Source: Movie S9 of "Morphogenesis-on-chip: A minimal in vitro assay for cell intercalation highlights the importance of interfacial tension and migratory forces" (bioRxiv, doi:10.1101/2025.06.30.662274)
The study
The authors place groups of four cells (quadruplets) on small adhesive micropatterns, as a minimal system for studying how cells exchange neighbours, and film the contacts between the cells. They use MDCK epithelial cells and Xenopus laevis mesoderm cells.

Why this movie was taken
It shows examples of the Xenopus quadruplets. Mesoderm was induced in the animal cap by injecting β-catenin and constitutively active Activin receptor mRNA; the tissue was dissected at stage 10, dissociated, and seeded on windmill-shaped fibronectin patterns, which are not visible in the frames. Cells are labelled with membrane GFP, shown in inverted grey (darker = more signal); brightness differs between cells. Spinning disk imaging, 60x objective, room temperature. Layout: a 4 x 4 grid, apparently one quadruplet per panel; some panels are blank by the last frame, probably because those recordings are shorter (not stated). Printed clock (apparently h:min) from 00:00 to 02:28, 100 frames, so about 1.5 min apart. No scale bar.

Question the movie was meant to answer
How do the shapes of the four cells and the contacts between them behave over time, and does this differ between quadruplets?

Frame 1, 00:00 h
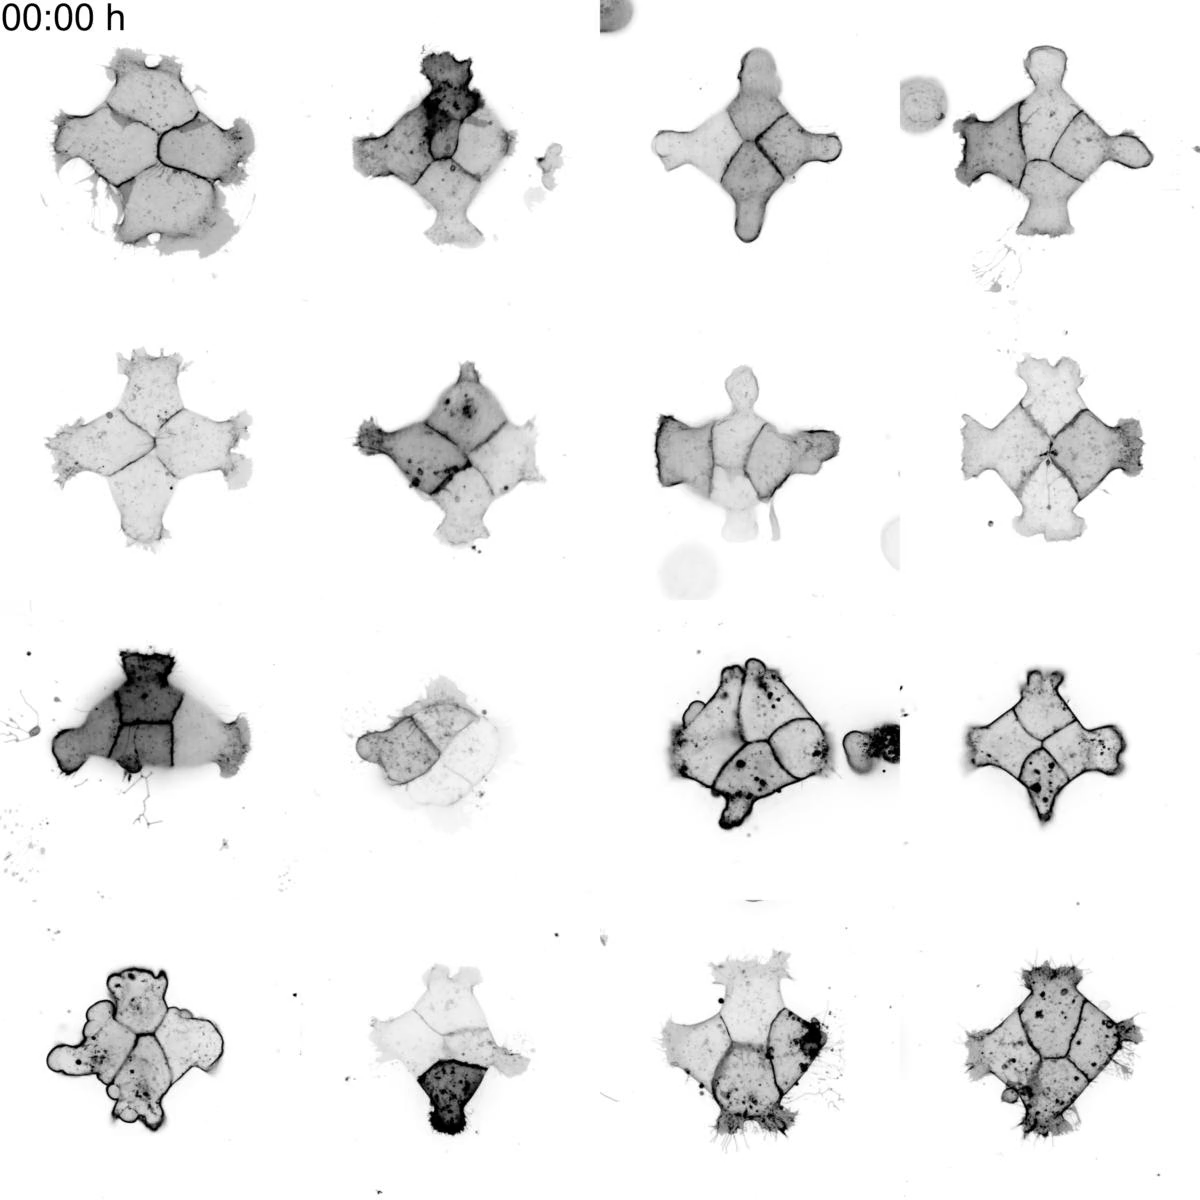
Each quadruplet is a minimal tissue of four Xenopus mesoderm cells, which use integrins to grip the fibronectin and cadherins to hold each other. In the gastrula, such cells crawl between one another during convergent extension. In a neighbour exchange (T1), the junction joining one opposite pair shrinks to a four-way vertex, and a new junction then grows between the other pair. Actomyosin tension, adhesion and pulling by protrusions can all contribute. Membrane GFP shows only the outlines, so forces must be inferred from shape.

At the start, most quadruplets are already cohesive, with straight or gently curved contacts. They occupy different points along the exchange path: some have a clear central junction, such as the one joining the upper and lower cells in the last quadruplet, while others nearly meet at one point, as in the right-hand quadruplet of the third row. Most cells extend an arm outward, probably along the hidden fibronectin, and the straight or inward-curved free edges between arms suggest cortical tension between anchored ends. Arm tips vary from ruffled, lamellipodium-like sheets with fine filaments to smooth, rounded lobes resembling blebs, so protrusive activity already differs between quadruplets. One frame cannot tell which central junctions are shrinking, growing or stable.

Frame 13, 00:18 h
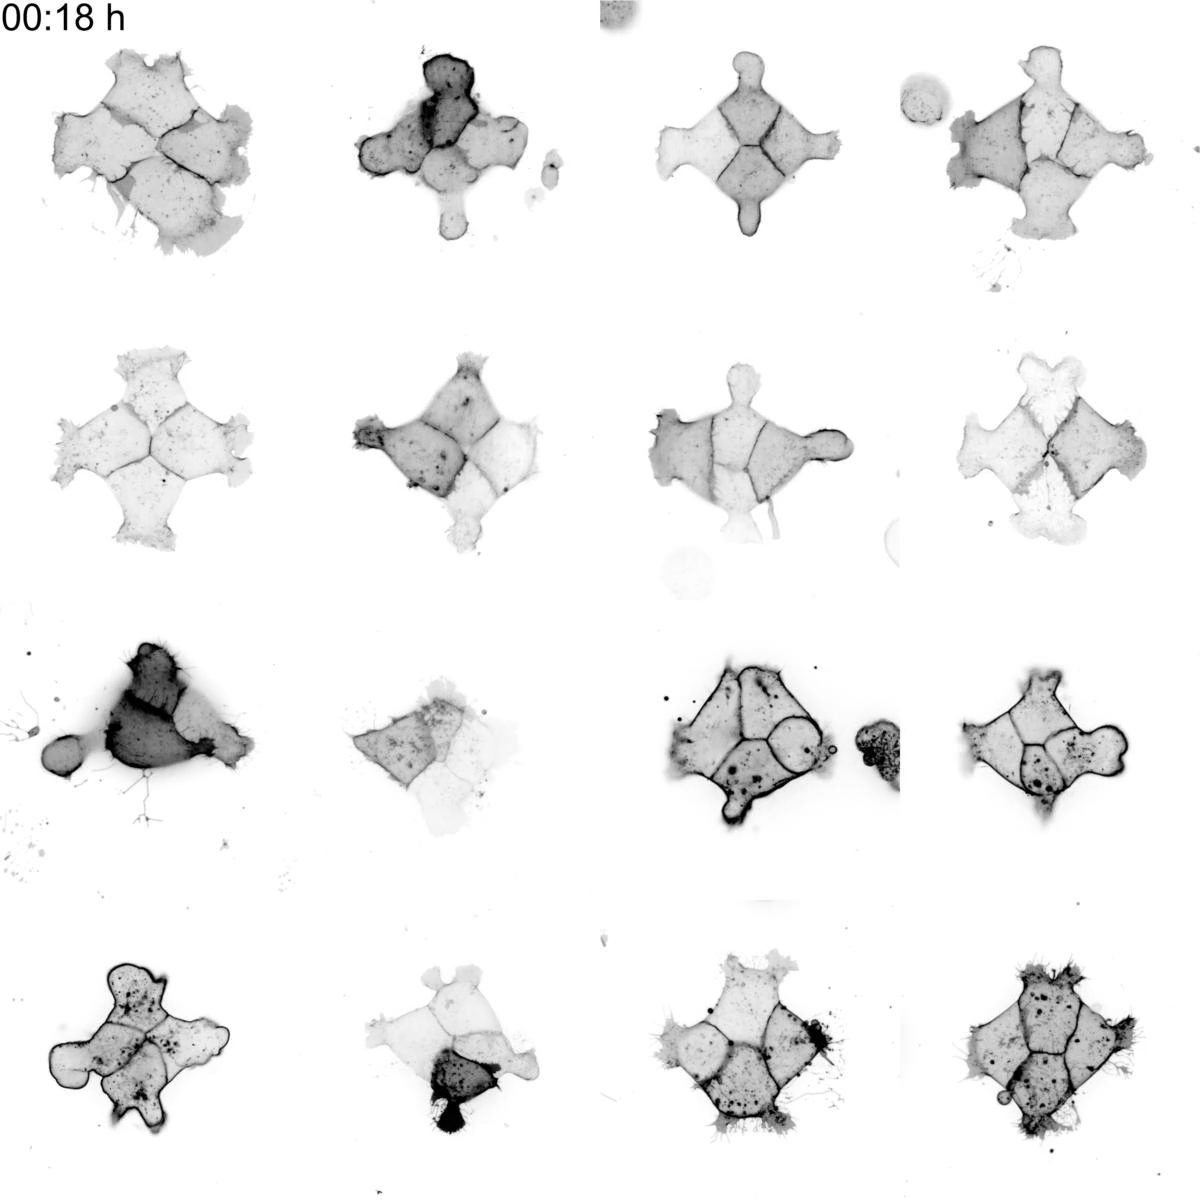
A first neighbour exchange is under way, while other quadruplets only adjust the contacts they have. In the third row's second, the left and right cells share a junction at 00:00; it shrinks as the upper cell's base narrows, and by 00:18 the upper cell's tip just reaches the lower cell between them. In the bottom row's first, the upper–lower junction has likewise shrunk almost to a four-way point. Elsewhere pairing holds: the first quadruplet's left–right junction shortens, the second row's first lengthens its own, and the upper–lower junction grows in the third of the top row. The last quadruplet of the third row opens from near a point into an upper–lower junction within about five minutes. Unequal tension or adhesion could drive this, but so could pulling by the arms.

Arm behaviour also switches: the second quadruplet's ruffled tips become smooth, bleb-like lobes, so protrusion type is not a fixed trait of a cell.

In the first quadruplet of the third row, the left cell's arm tip is suddenly isolated and rounded at about 00:10, while the lower cell bulges into the vacated space. The left cell may have let go, or its body may have lifted out of the imaged plane.

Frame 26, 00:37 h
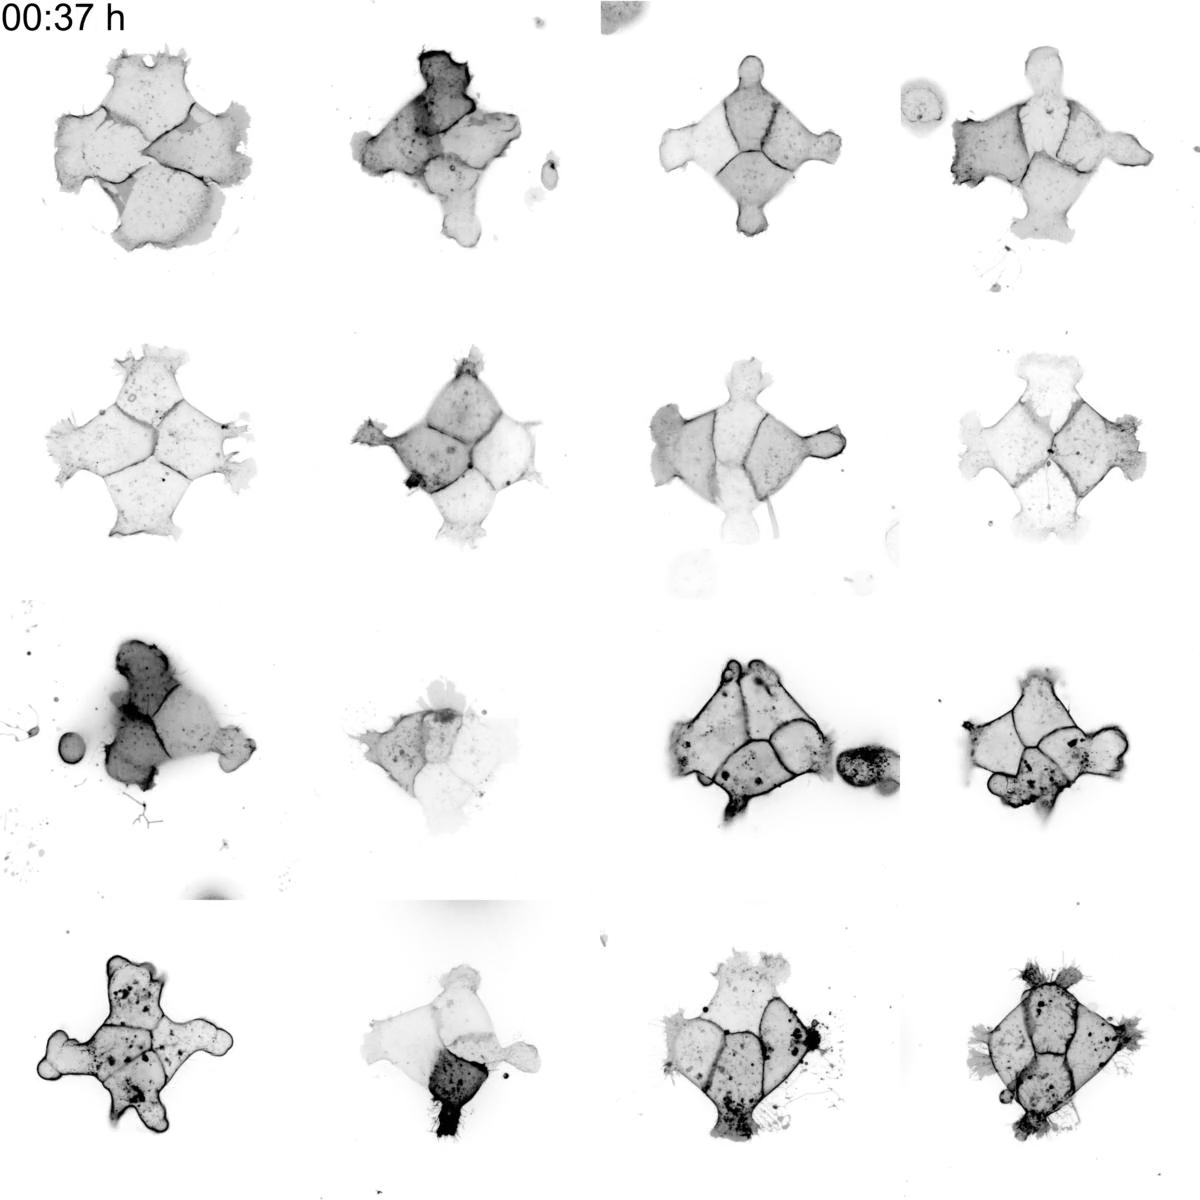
Three quadruplets now swap neighbours, so these mesoderm cells can exchange within tens of minutes. In the third row's second, upper and lower cells share a junction from about 00:21 and it widens, keeping left and right apart. In the bottom row's first, the cells meet at a point until about 00:22; then a new left–right junction appears by 00:25 and lengthens, the ordered shrink, vertex and growth of a T1. In the second quadruplet, the upper cell's tongue narrows and leaves the lower cell by about 00:33, and the left and right cells meet behind it by 00:37, where their membranes overlap.

Protrusion does not map simply onto exchange. In the bottom row's second, the strongly labelled cell thrusts a spike along or over its right neighbour and withdraws most of it within about fifteen minutes, while the left–right junction shrinks to nearly a point. The last two bottom-row quadruplets keep their upper–lower junctions despite active arms. The second row's second grows a short left–right junction from a point.

Smooth lobes, including one bulging from the lower cell in the third row's last quadruplet, fit pressure-driven blebbing. In that row's first, the left lobe looks joined again at 00:27–00:33 and isolated soon after, so its connection probably leaves the imaged plane.

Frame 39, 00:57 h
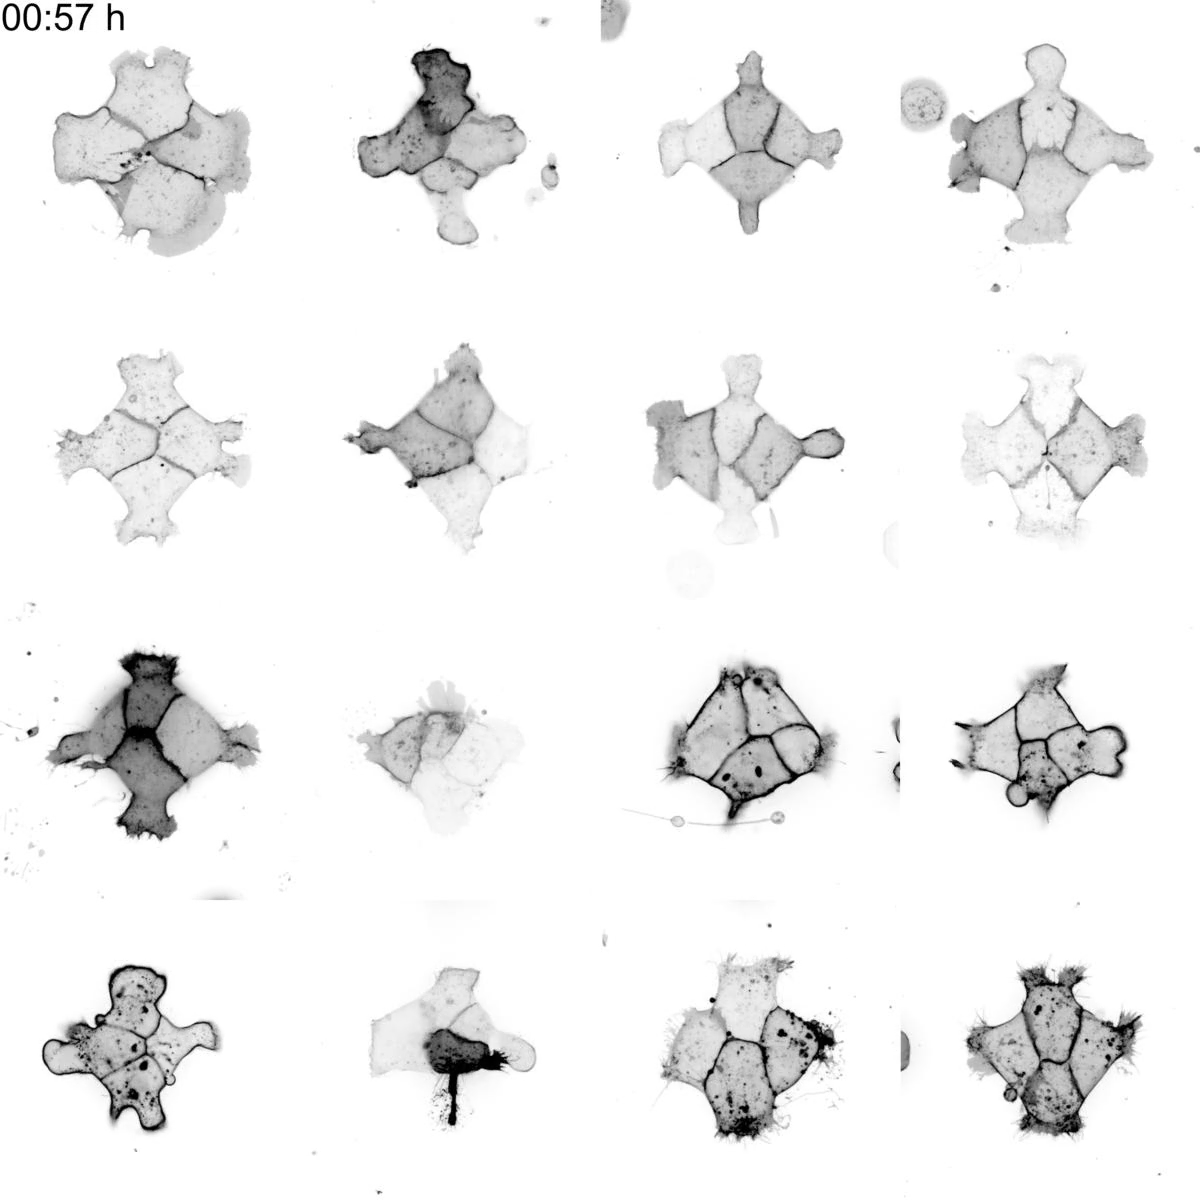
Protrusions are now reorganising whole cells, and in one quadruplet this accompanies an exchange. In the bottom row's second, the strongly labelled lower cell extends an arm beside or over its right neighbour from about 00:43, its body shifts that way, and its old lower arm thins to a thread. Probably the new arm gains traction while contraction empties the old one. The left and right cells separate at the same time, and the upper cell meets the shifting cell directly, clearly by 00:51.

Other contacts survive large shape changes. In the second row's first, the left cell abruptly loses its arm around 00:48, leaving membrane on the pattern, and respreads by about 00:55; its left–right junction holds throughout. In the third row's last, the upper–lower contact closes almost to a point around 00:40 as the lower cell's lobe swells, then reopens when the lobe withdraws. In that row's first, the left lobe rejoins by 00:43, and the upper and lower cells hold a short, strongly labelled junction; folded membranes, not only cadherin, could concentrate the GFP.

The second row's third shortens its upper–lower junction to well under half its length, as its right cell advances toward the left one. The exchanges in the top row's second and bottom row's first hold.

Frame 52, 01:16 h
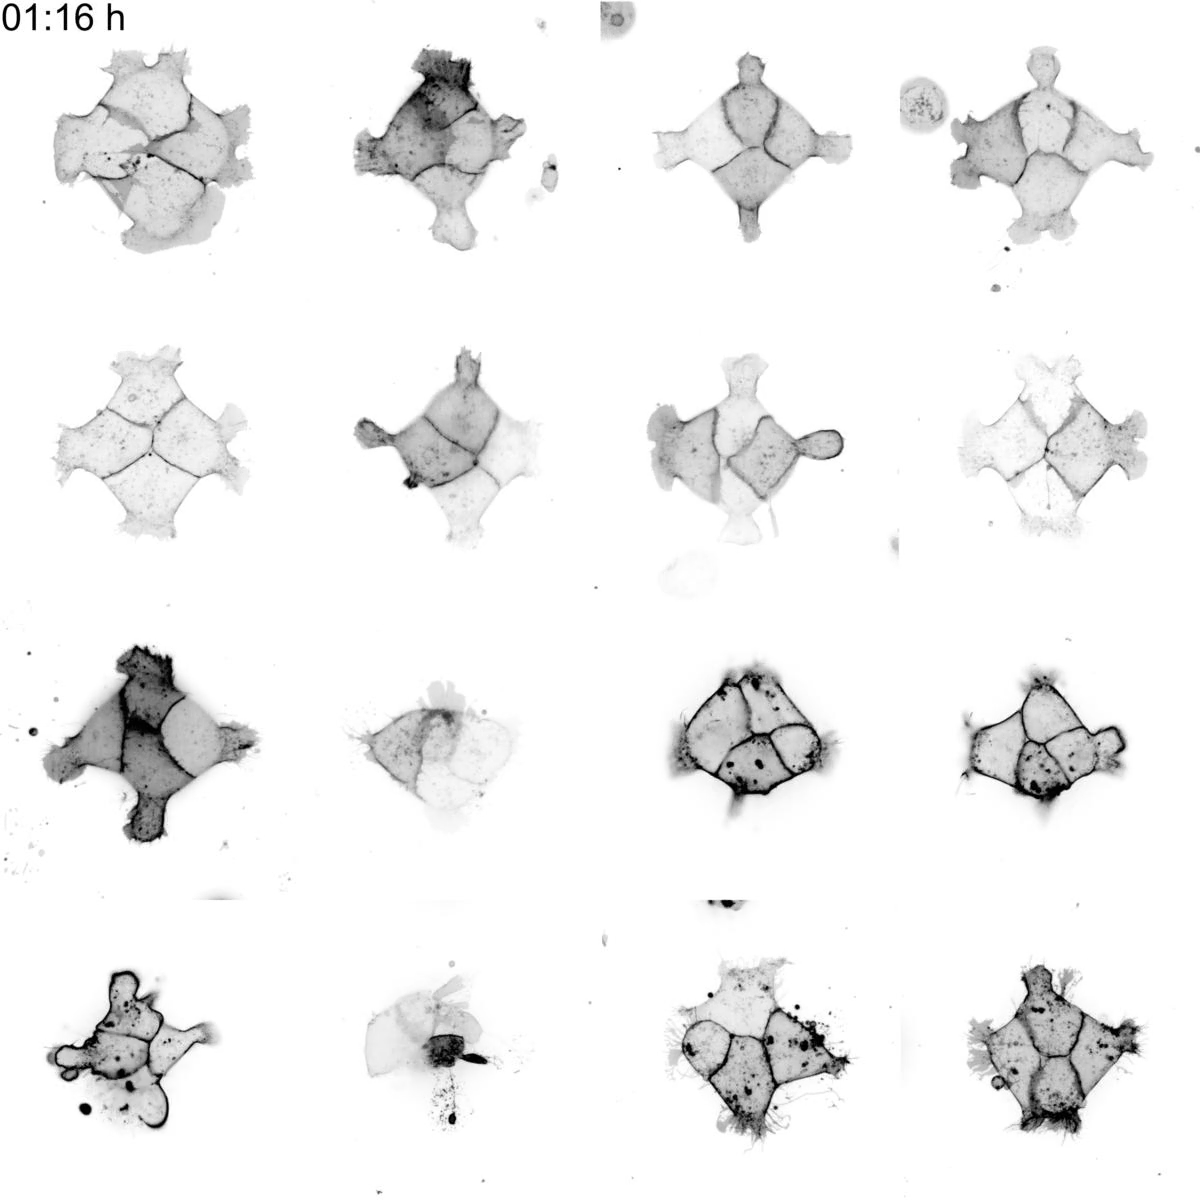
Two quadruplets lose their integrity while the rest keep remodelling. In the second bottom-row quadruplet, the strongly labelled cell's new arm does not produce lasting migration. Its neighbours' arms narrow from about 01:10, then between 01:13 and 01:16 the cell shrinks to a compact block and its lower tether is reduced to scattered membrane fragments. Lost substrate grip under cortical contraction would explain this, though cell damage is possible. Next to it, in the first bottom-row quadruplet, the lower cell abruptly becomes hazy and swollen beside shed debris, suggesting failing membrane integrity or rounding out of focus.

Elsewhere, the second row's second quadruplet shortens its left–right junction almost to a four-way point again. The third of that row stays just short of one, its upper and lower cells joined by a very short junction. The first quadruplet and the last of the second row keep short left–right contacts, the former partly as overlapping membranes, so a short junction can last without switching pairs.

In the third row's first quadruplet, the lower arm withdraws by 01:06 and re-extends by 01:10 while the upper–lower junction persists, so that contact tolerates a transient loss of outward pull.

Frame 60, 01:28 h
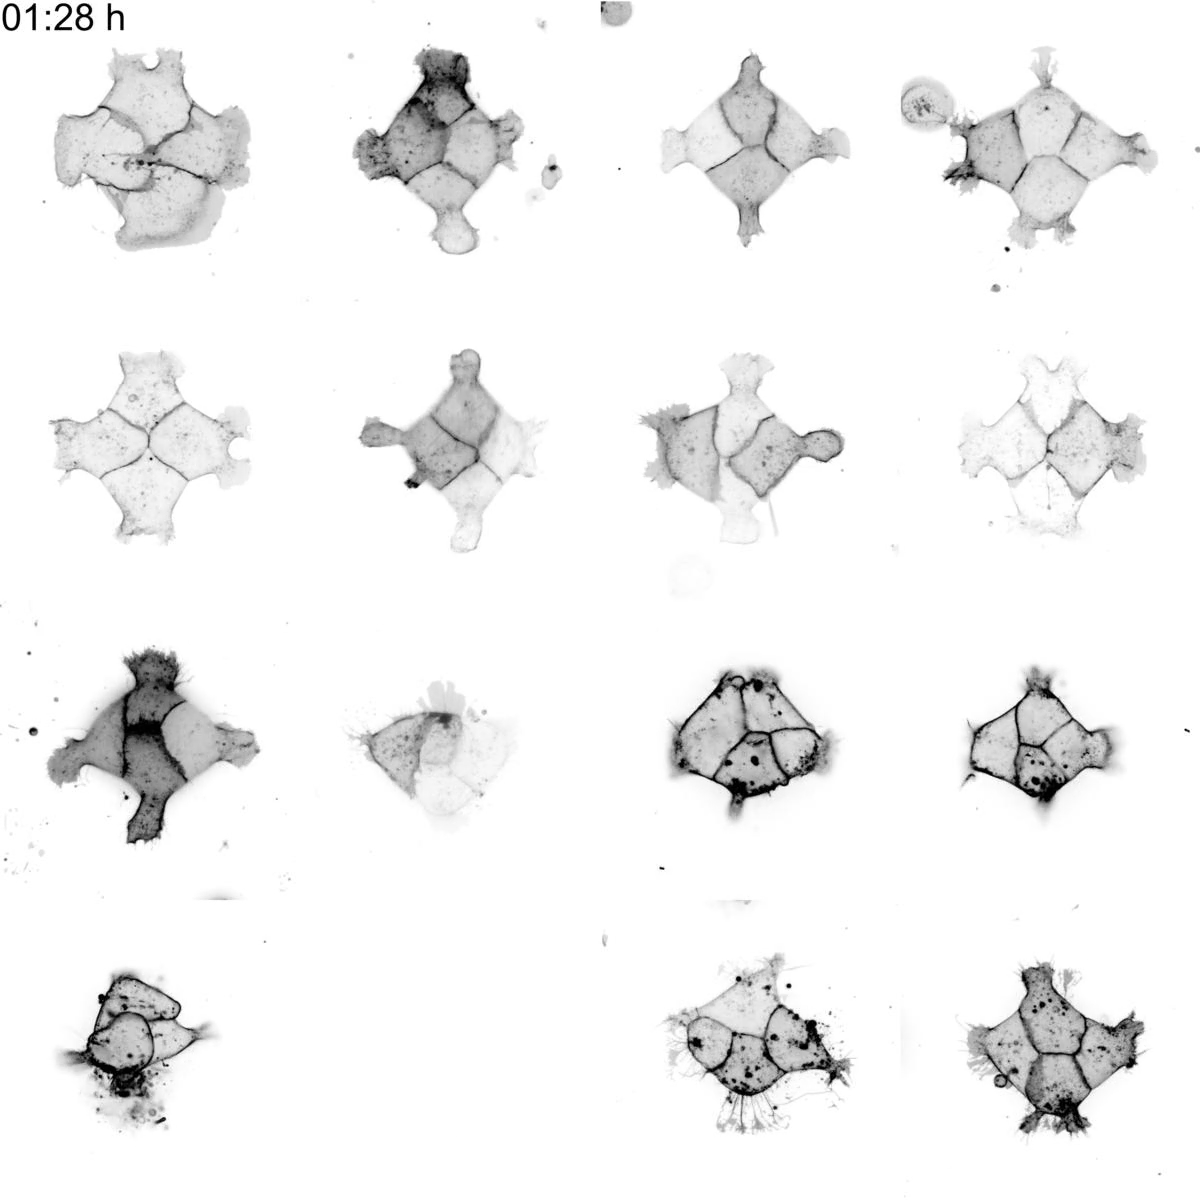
The two failing quadruplets come apart, and the surviving cells reorganise. In the bottom row's second, the strongly labelled cell collapses between 01:16 and 01:18 into a dense remnant, leaving threads radiating over its former arms like retraction fibres; the remnant fades against a neighbour by about 01:22. Its right neighbour is no longer distinguishable either. Two smooth, rounded cells remain with a distinct contact until the recording ends near 01:25, so cell–cell adhesion outlasts spreading. Violent retraction and damage are both possible. In the bottom row's first, the lower cell is reduced to debris; the left cell rounds over its site while the upper cell tilts and withdraws its arm, probably because the pulling forces are no longer balanced.

In the bottom row's third quadruplet, the lower cell retracts its arm and rounds, leaving a fan of membrane strands, presumably retraction fibres on fibronectin. Its junction with the upper cell persists, so contact topology tolerates lost protrusive pull.

In the top row's fourth, the upper cell's arm thins to strands from about 01:22, so its anchorage is weakening while its contacts still hold. The second row's first moderately shortens its left–right junction, and its neighbour keeps a very short one; neither exchanges.

